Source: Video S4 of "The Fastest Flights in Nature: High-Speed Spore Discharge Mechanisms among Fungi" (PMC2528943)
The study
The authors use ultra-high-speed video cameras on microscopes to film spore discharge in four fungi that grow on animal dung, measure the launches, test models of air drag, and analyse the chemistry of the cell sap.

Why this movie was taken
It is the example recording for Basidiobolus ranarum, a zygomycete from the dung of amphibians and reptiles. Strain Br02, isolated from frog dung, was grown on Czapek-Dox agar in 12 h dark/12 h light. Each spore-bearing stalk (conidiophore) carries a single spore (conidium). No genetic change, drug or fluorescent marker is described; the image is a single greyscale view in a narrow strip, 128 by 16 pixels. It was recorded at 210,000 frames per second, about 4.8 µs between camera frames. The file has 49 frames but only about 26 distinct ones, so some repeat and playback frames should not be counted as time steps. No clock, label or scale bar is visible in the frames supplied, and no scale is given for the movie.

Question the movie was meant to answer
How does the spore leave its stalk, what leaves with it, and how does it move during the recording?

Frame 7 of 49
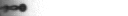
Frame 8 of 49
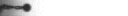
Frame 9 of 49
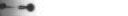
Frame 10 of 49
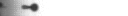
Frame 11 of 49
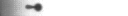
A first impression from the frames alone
One-sided sap spray, sideways drift and spin of the projectile all agree in sense, suggesting the tear steers the shot. Seen: at firing (frames 7-8) the dark cloud at the torn base extends further to one flank of the conidiophore. Afterward the conidium does not fly exactly along the image axis but drifts steadily toward the opposite flank, by roughly 2 degrees (rough reading of its centre in frames 9-24), and the sleeve swings toward that same opposite flank. The body axis therefore turns away from the flight path, so by frames 18-19 the body may fly at roughly 8-9 degrees to its path. The notes describe the tilt but not the drift or the agreement with the spray side. Established: sap expelled to one side at the tail pushes the tail the other way, giving both a sideways velocity and a spin of this sense. Inference: wall that opens unevenly around its circumference could set launch direction and spin, a source of shot-to-shot scatter in range. Caution: the stalk entered at a slight angle in the same sense, so part of the drift may just be original aim.

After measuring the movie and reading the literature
Sideways spore drift is just its original aim
In the one launch filmed, a frog-dung fungus spore that seemed to be pushed sideways by a spurt of sap flew, within measuring error, along the line its stalk tip already pointed, while the empty sleeve behind it swung a few degrees for a reason the movie cannot settle.

The test that steering most needs, spray side against drift and spin over many launches, cannot be run: there is one Basidiobolus launch in one view. What follows holds for that launch only.

Basidiobolus fires its spore when the bulb below it ruptures around its wall. The first reader proposed that here the wall opened unevenly, sprayed sap to one flank, and so pushed and spun the spore toward the other.

The drift is there but looks like aim. The spore climbs at 1.52+-0.06 degrees over frames 8-14, and injected tilts are recovered. Before firing, the bulb-to-spore axis already had that tilt: 1.5 degrees by shape fits, 1.6 by centroids. Cruder masks spread from 0.3 to 2.1 degrees, so a push below about 1.2 degrees cannot be excluded. The early flight line runs back through the loaded spore and bulb; the line through later frames misses by 0.1-0.15 pixel. The path steepens to 2.1 degrees late, while the spore fades into a saturated background; I suspect bias but did not prove it.

The spray side does not hold. More dark material lies below the axis in frame 7, but more lies above in frames 8, 9 and 10, for all six line and window choices. Spray, stump and sap thread cannot be separated, so a first, brief lower jet remains possible.

The tail swing is real: 0 degrees in frame 8 to 6.6 in frame 18. A copy of the body moved along the path and faded without turning does not reproduce it, and injected turns are recovered. Noisier column fits disagree in single frames, such as frame 9. Whether the spore turns or only the sleeve bends is undecided, because the spore has no mark. The cause is untested: the breaking thread lies on the side toward which the tail moves, so a pull fits as well as a jet.

Other species do not settle it. Pilobolus flies at 2.7 degrees against a loaded axis of 2.9-4.0 at usable thresholds; that gap may be real or error. Ascobolus and Podospora give no axis.

The source paper prints this launch as Fig 1d and describes the rupture and carried tip, not drift or swing. The nearest other paper opened describes the same rocket in a sister genus. What remains is a small, unexplained tail swing in one launch; steering is not supported.

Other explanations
1. Uneven tear steers the shot by a detectable amount. For: frame 7 lobe below, drift above. Against: flight matches the loaded axis. A push under about 1 deg is not excluded. About 0.1.
2. Uneven tear sets the spin only. For: sense fits the frame 7 lobe and the swing is present from the first flight frames. Against: material is on the other side in 3 of 4 frames. About 0.25.
3. Breaking thread or recoiling stump pulls the tail up. For: thread about 1 px and stump 2-3 px above the flight line. Against: thread already separate from the sleeve in frame 9 while the swing continues, so inertia must carry it. About 0.35.
4. Only the sleeve bends at the neck. For: the paper says the tip separates in flight in half of its sequences, so the joint is weak; in some frames (10, and some fits of 13, 16 and 18) the sleeve line crosses the path near the neck. Against: the fitted neck is itself mostly displaced upward, by up to about 0.6 px in frames 15-18, as in whole-body turning. The spore has no mark. About 0.25.
5. Late path curvature is real lift or push. Against: fitted radius shrinks from 4.1 to 2.5 px as the image saturates. Not settled. Swing about the centre of mass would bias the path by only 0.1-0.4 deg for assumed offsets of 0.5-2 px.
Items 2-4 share the swing; item 5 is separate.

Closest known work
Nearest opened: PMC2528943, the source. Same: this launch, rupture around the wall, tip carried off. Differs: no analysis of direction, tilt or swing.
PMC13370150 (opened, passages): sister genus; describes the rocket launch by backward ejection after circumferential rupture and the remnant carried on the conidium. No flight direction or spin in the passages read.
Search hits not opened: PMC2612744 (basidiomycete discharge, another mechanism), PMC9039801 (plant spore dispersal video review).
Left as new: only a measured tail swing of about 5-7 deg over ten frames in one launch, and a path matching the loaded axis. Seven searches found no report of either in Basidiobolus; older papers outside the open collection were not reachable.

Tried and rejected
Steering as the cause of the drift: rejected, since the loaded axis has the same tilt. Fading as the cause of the swing: rejected by a no-turn control. Binary masks for the axis: unstable. Stalk slope as aim: contaminated by the bulb flank and frame edge; taken at face value the flight would deviate downward, against the claim. Sleeve after frame 19 and spore after frame 24: too faded. Column-line fits of the sleeve as a test of hinge against whole-body turning: too noisy to decide. Pilobolus as support for flight along the axis: withdrawn, the difference is 0.2-1.2 deg and depends on threshold.

